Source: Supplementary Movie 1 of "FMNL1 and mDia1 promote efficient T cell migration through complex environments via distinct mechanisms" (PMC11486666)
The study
The authors compare two formins (actin-polymerizing proteins), FMNL1 and mDia1, in mouse T cells, using knockout cells in lymph nodes, on flat surfaces and in collagen gels.

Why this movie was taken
It is part of the lymph node comparison of wild-type and FMNL1 knockout (KO) T cells. Both were activated ex vivo, labelled with different dyes (CFSE or VPD), mixed 1:1 and injected into wild-type recipient mice. After 18-24 h the lymph nodes were removed, kept perfused at 35-37°C and filmed by two-photon microscopy. Single panel, apparently a maximum Z-projection (Z-step 3 µm): wild-type red, FMNL1 KO green. Lines show each tracked cell's path over the prior 10 min; the smooth round balls are probably tracking-software markers placed on cells (not stated). A stack about every 30 s; printed clock (min:s) runs 0:00 to 30:26. Scale bar 40 µm.

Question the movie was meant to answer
How do wild-type and FMNL1 KO T cells move within the same lymph node, and does their movement differ?

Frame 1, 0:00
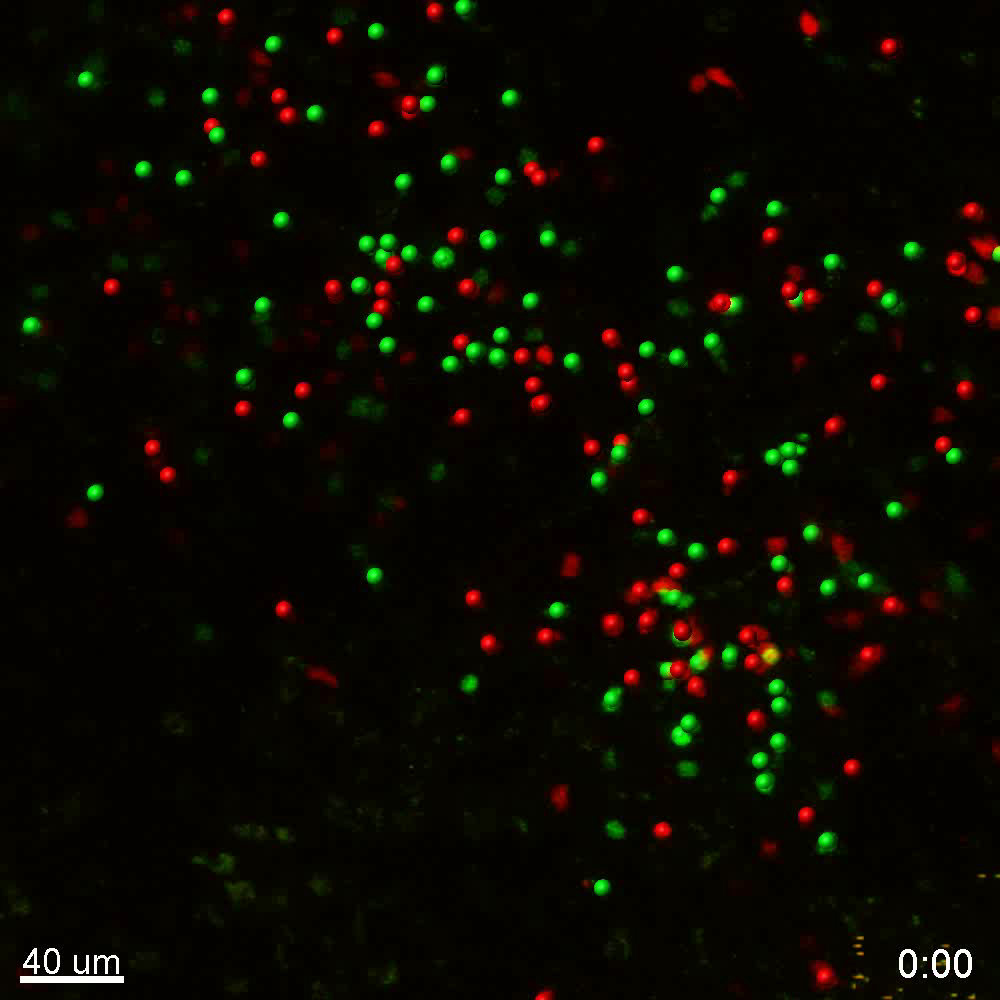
Activated T cells of two genotypes, wild-type and FMNL1 KO, share one lymph node and so meet the same tissue and the same guidance cues. Most of the dark space between them is probably packed with unlabelled host lymphocytes and stroma. In other work, T cells crawl through such tissue in an amoeboid way, along fibroblastic reticular cells and stimulated by CCR7 ligands such as CCL21. Actin polymerization pushes the front outward, while myosin II contracts the rear and helps drive the bulky nucleus through narrow gaps. Formins add unbranched filaments to this network, alongside Arp2/3's branched ones. The experiment asks whether losing FMNL1 slows or redirects this crawling, or whether mDia1 and other nucleators can sustain it.

At the start, both populations have reached the node and intermingle in the same regions, including mixed clusters, so KO cells can enter and occupy this tissue; one field cannot measure homing efficiency. Several unmarked wild-type cells are elongated, consistent with polarized migration, but the round markers hide most cell bodies, so shape cannot yet separate the genotypes. Apparent contacts, and the cell carrying both dye signals, may be cells overlapping in depth. No paths have accumulated, so motility is still unknown.

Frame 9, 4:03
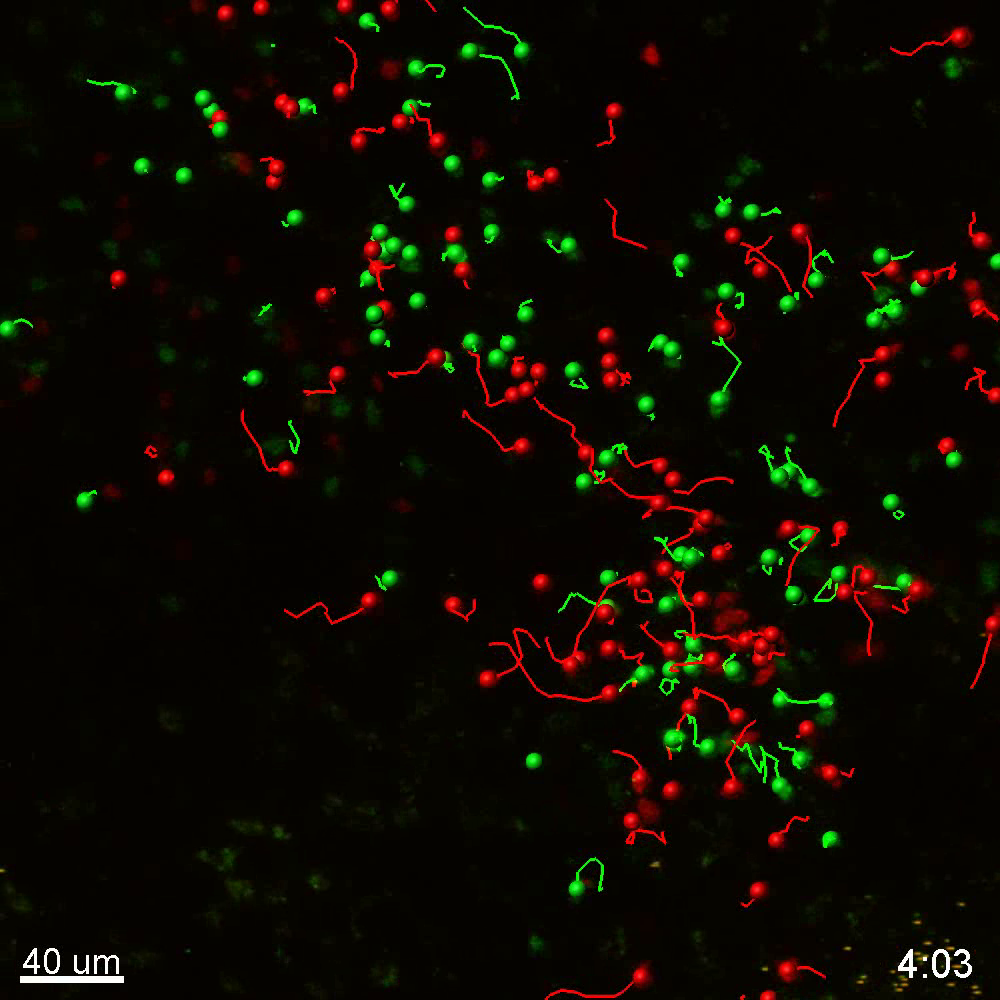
Both populations are crawling, but over these first four minutes wild-type cells more often make long, persistent runs. Several have covered roughly 30-50 µm, including some between the two dense regions, fast enough to imply active amoeboid migration. Many FMNL1 KO cells instead leave short, hooked or doubled-back paths, and some in the upper region have hardly moved; about half end within 5 µm of their start, against about a fifth of wild-type cells. The overlap is real, though: one KO cell travels nearly 30 µm and a few others about 20 µm, and some wild-type cells stay almost still. FMNL1 is therefore not strictly required for crawling; mDia1 or Arp2/3 probably sustains it.

Tissue drift cannot explain these paths: headings vary among neighbours, close pairs of KO cells do not step together, and the background tissue shifts only about 1 µm. Work in other settings places FMNL1-dependent actin at the T-cell rear, helping push the nucleus through tight gaps (PMC7308091). Frequent stalling at such gaps could shorten KO runs, but the nucleus is not visible here, and weaker polarity or longer cell contacts would look similar.

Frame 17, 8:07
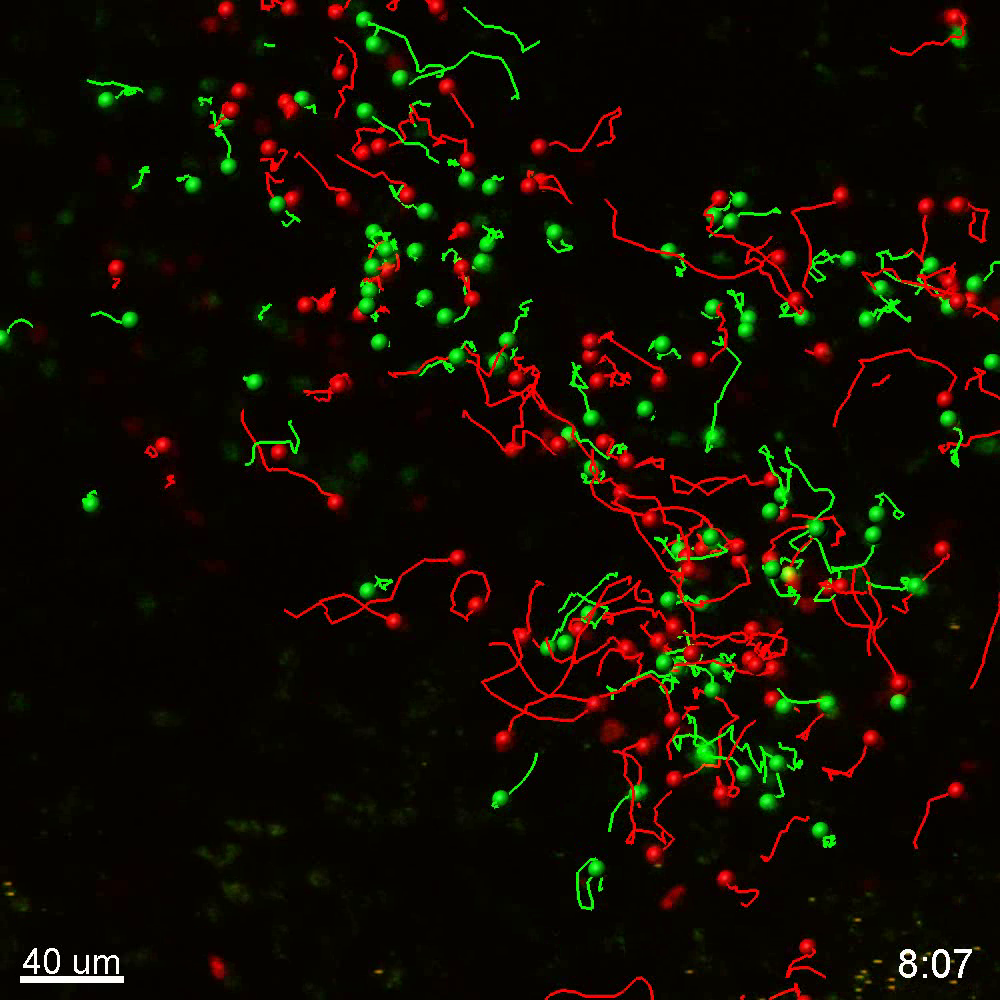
Wild-type cells keep up their faster exploration while many FMNL1 KO cells stay local, so the early difference was not just a brief pause. Since the lines still hold the whole history, path length can be compared: the longest wild-type paths reach roughly 80-95 µm in eight minutes, about 10-12 µm/min, within the range reported for lymph node T cells in other work (averages above 10 µm/min; PMC4865483). A few of these cells end 70-76 µm from where they began. Others curve or loop back through the lower dense region, so they keep crawling while turning and search the area rather than heading to one target.

Many KO cells, especially in the upper cluster, instead fold short paths over a small area. They wiggle without much net displacement, which suggests protrusion continues but advance often fails, perhaps at tight gaps. A few KO paths are 50-65 µm long, so the crawling machinery can still work, but these cells end only about 8-43 µm from their starts. Both genotypes occupy the diagonal corridor between the dense regions, possibly a shared stromal route. Some wild-type cells remain nearly still, and broken tracks may shorten some paths.

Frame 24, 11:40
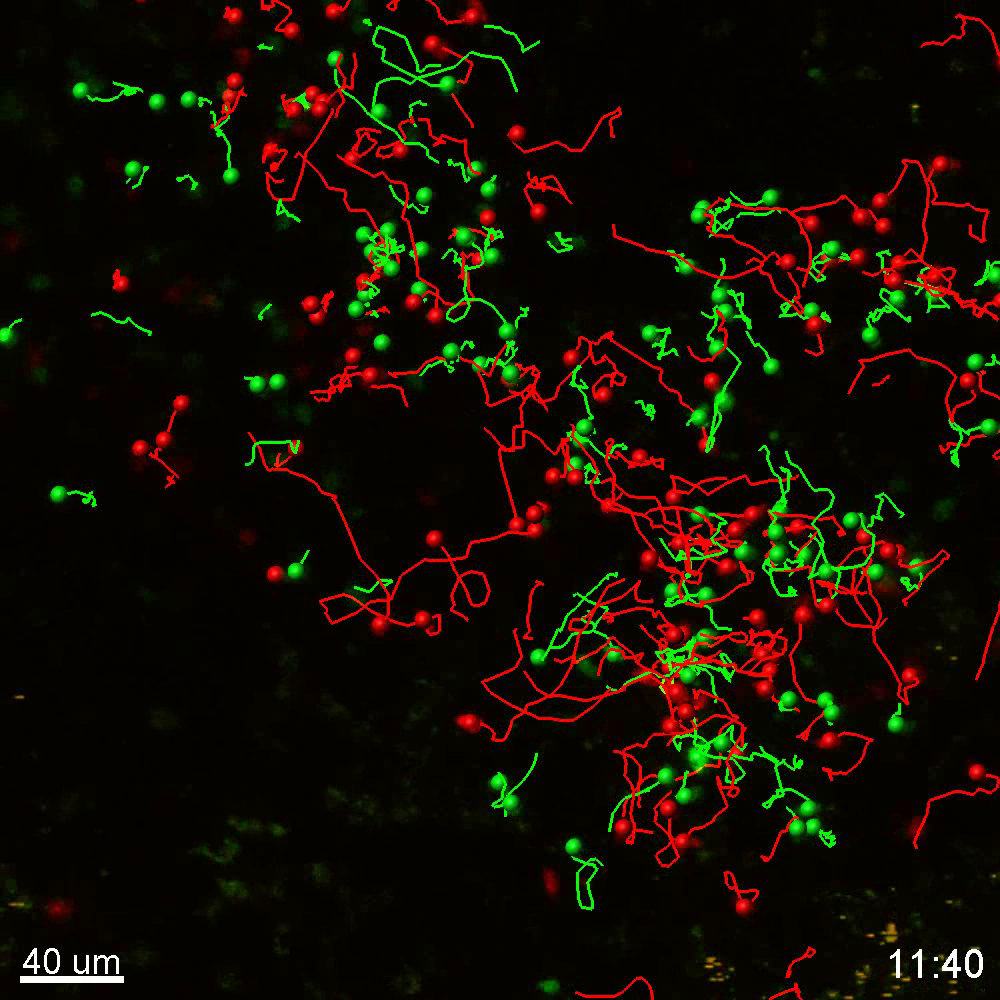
Wild-type cells keep crossing ground where FMNL1 KO neighbours barely advance, which makes a purely local block in the tissue less likely. One wild-type cell travels about 45-50 µm down through the upper cluster in 3.5 min, roughly 13 µm/min, passing KO cells still folding short paths there, although the projection may hide a difference in depth. Another covers a similar distance through the sparse area to the left. Others enter that area from above and from the left and come close together near its centre. Such differing headings fit individual searching better than one shared gradient or tissue drift.

KO cells still reposition. One upper cell runs about 32 µm in these 3.5 min, near 9 µm/min, but the run brings it back to within about 6 µm of where it began, after almost 90 µm of crawling in all. Motility is therefore not lost; this cell simply gains little ground from it. FMNL1 probably helps the cell body follow the front through gaps, but weaker polarity remains possible. Some wild-type cells also stay put. Lines without cells are probably lost tracks, so they do not show arrest.

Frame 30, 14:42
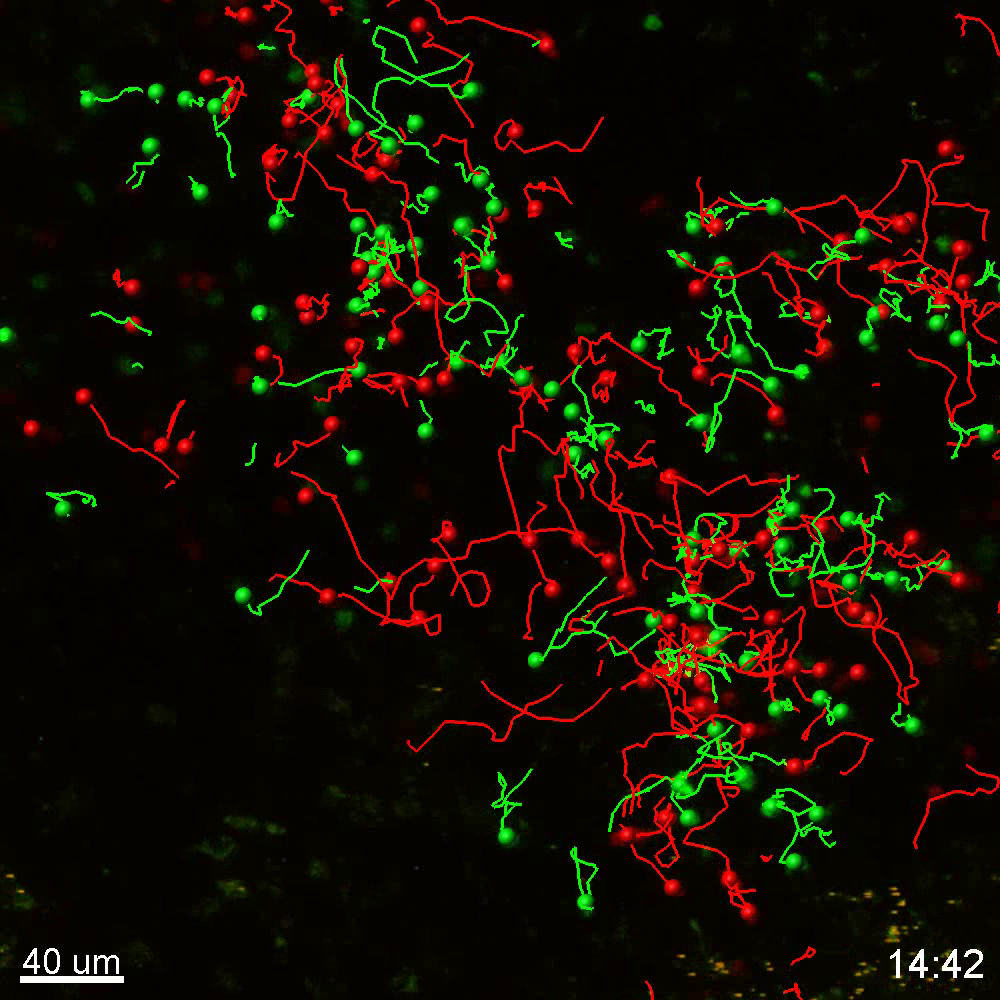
Wild-type cells keep making longer advances than most FMNL1 KO cells, in both sparse and dense regions. In the sparse area to the left, one wild-type cell crawls about 30 µm in three minutes, near 10 µm/min, while a KO cell nearby shifts only a few micrometres. Several wild-type cells also leave the central corridor on roughly parallel downward paths. KO cells beside their starting points mostly stay put, so tissue drift is unlikely; a shared stromal path or cue could align them, but no stroma is labelled.

KO cells still make real runs. One that began beside a wild-type cell at lower left moves about 20 µm the opposite way, and another appears to cover about 30 µm near the upper cluster. Other nucleators can therefore sometimes drive whole-cell advance, which again points to less frequent success. Many KO cells in the upper cluster remain local. Because older path segments now expire, a shortened line does not by itself mean slowing.

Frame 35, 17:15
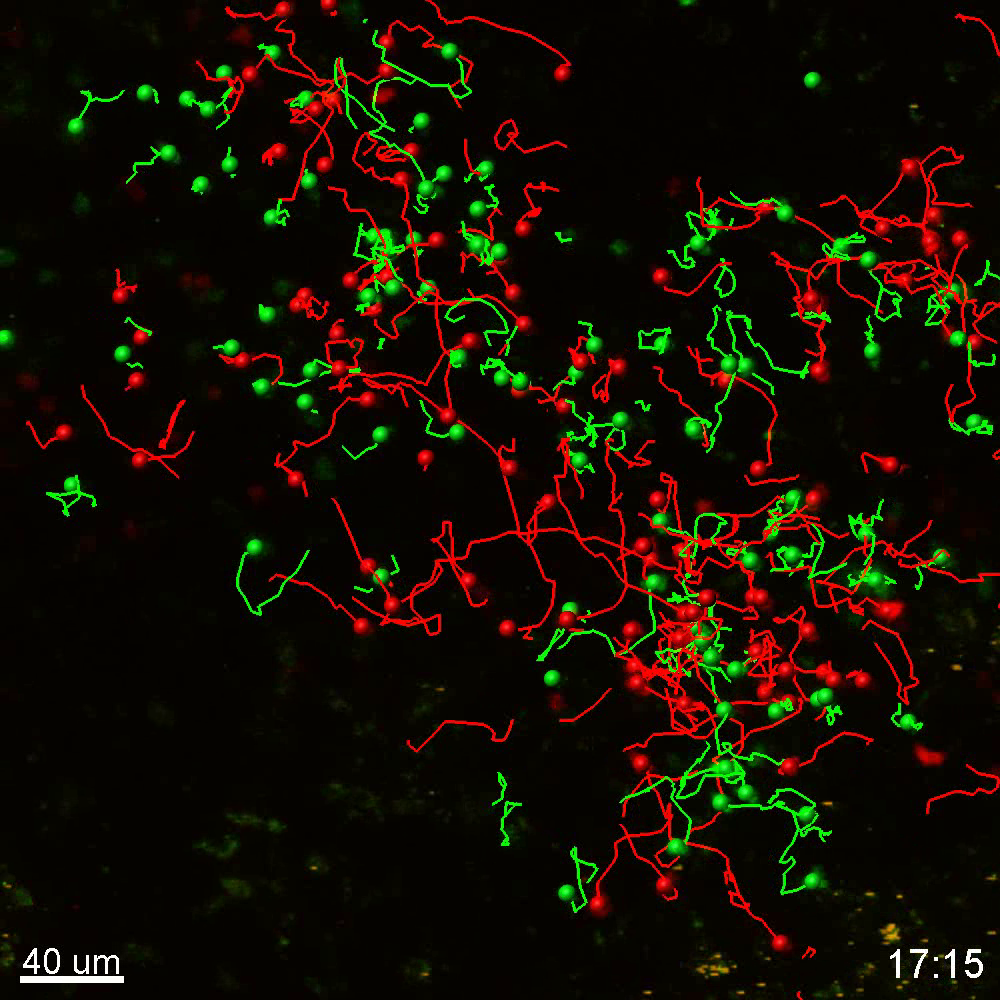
Wild-type cells still make the longer net advances, but the finer timing shows that both genotypes move in stop-and-go fashion. At the lower edge of the lower dense region, one wild-type cell descends about 30 µm, mostly in the last minute, toward a KO cell that shifts only about 8 µm. Another wild-type cell creeps nearby, then steps roughly 10 µm in the last 30 s.

FMNL1 KO cells can burst too. At lower left, one turns and makes about half of a roughly 20 µm run in a single half-minute step, and another, in the lower dense region, retraces much of its path for a similar distance, speeding up late. Brief fast advance and repolarization therefore survive without FMNL1, presumably through Arp2/3 and other formins. Such bursts are rarer and shorter, though: KO cells pause in about a fifth of half-minute steps, against a tenth for wild-type cells, and even while moving they go at about 6.5 rather than 9 µm/min. The deficit therefore combines more pausing with slower advance. Poor nuclear passage at tight gaps would fit, but weaker force generation or unstable polarity fits equally well. Many KO cells in the upper cluster remain local, as before.

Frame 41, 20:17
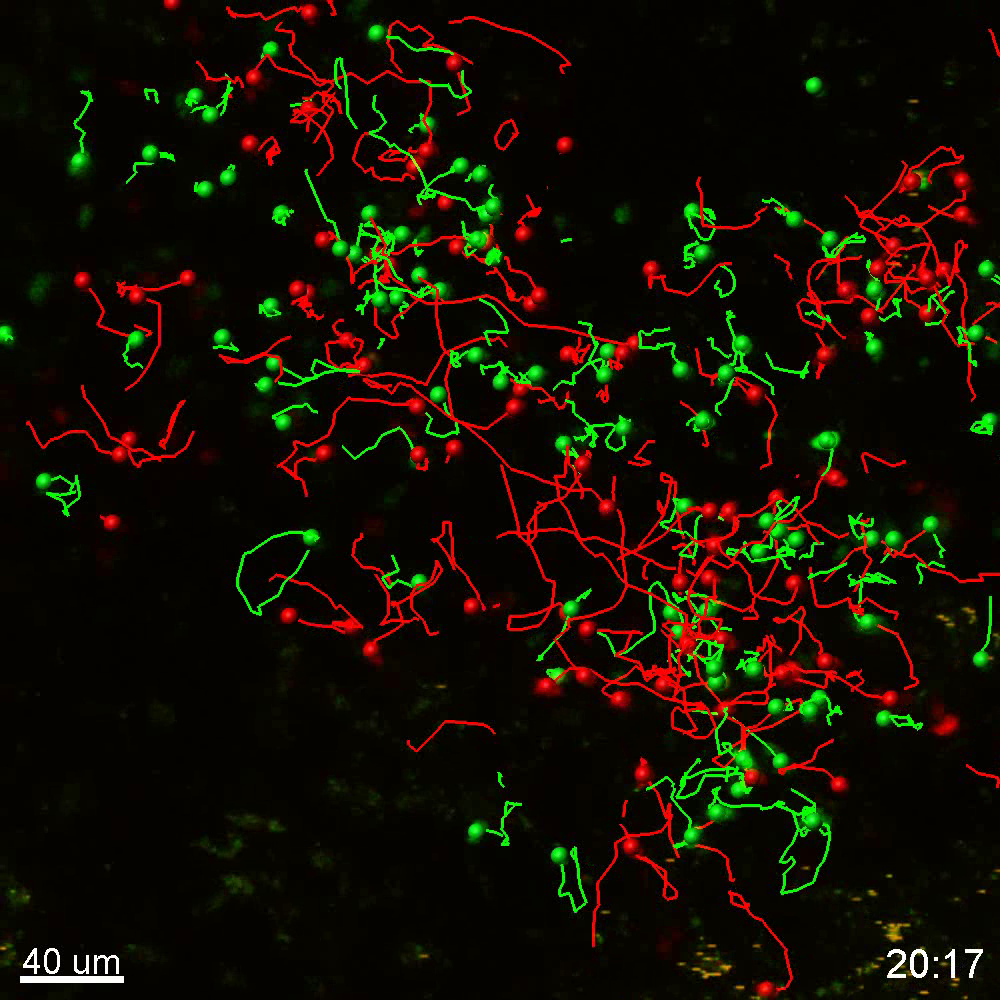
Wild-type cells turn movement into new territory more often, yet this interval also holds some of the longest FMNL1 KO runs so far. One wild-type cell leaves the upper cluster and covers about 40 µm into the central corridor in three minutes, roughly 14 µm/min. At far left, two others advance about 30-40 µm on separate headings while the KO cell between them shifts only about 7 µm. Typical net advance is about 13 µm for wild-type and 6 µm for KO cells.

KO movement takes two forms. A cell left of the lower dense region crawls over 20 µm but closes a circle near its start. Others keep their heading: one enters the upper cluster along a nearly straight path of about 28 µm in successive steps, near 9 µm/min, and two more above that cluster advance about 27-29 µm. KO cells can therefore generate force, turn and hold polarity for three minutes, presumably with mDia1 or Arp2/3, although most of them do not. Loops could come from unstable polarity or from retreat at tight gaps, and nothing here separates these.

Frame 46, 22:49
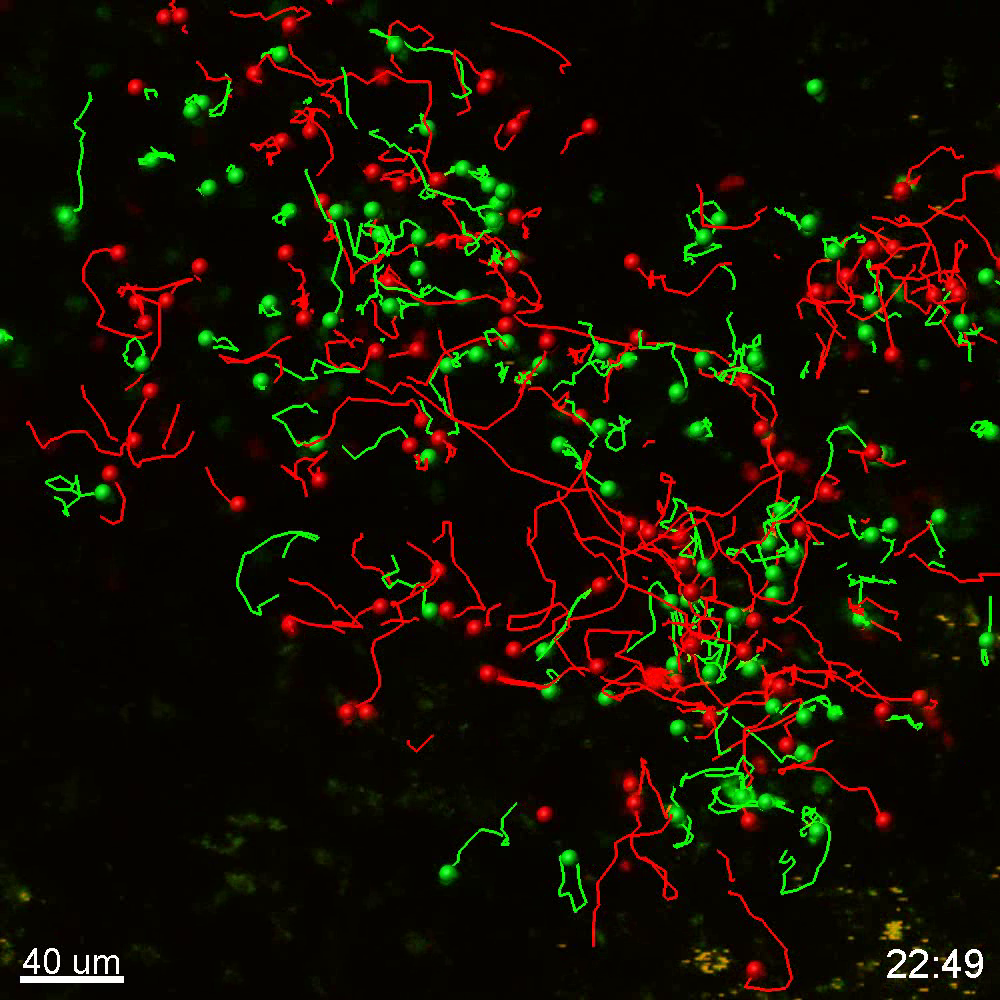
Wild-type cells now use one curved route between the right end of the central corridor and the lower dense region, but in both directions. Two climb out of the lower dense region onto its lower end, one of them covering about 29 µm in 2.5 min, while another creeps down it from the corridor, so they meet head-on. KO neighbours beside it shift only about 4-11 µm. A path shared by cells with opposite headings would fit a stromal fibre or vessel acting as a track better than a one-way chemokine gradient, but none is labelled, and chance overlap in depth remains possible.

FMNL1 KO cells also show that persistence is not abolished. The cell that had run into the edge of the upper cluster crosses it and continues out the far side, adding about 28 µm in small steps at near 11 µm/min. At upper left, one extends a straight path by about 22 µm, running near 12 µm/min for the first 90 s and then slowing. At far left, another breaks out of its looped territory and covers a similar distance in small steps. Other nucleators can therefore sometimes sustain polarity and whole-body advance for minutes, so the defect is probably one of reliability and speed.

Wild-type cells still pause: the one that descended at the bottom edge now moves only about 9 µm.

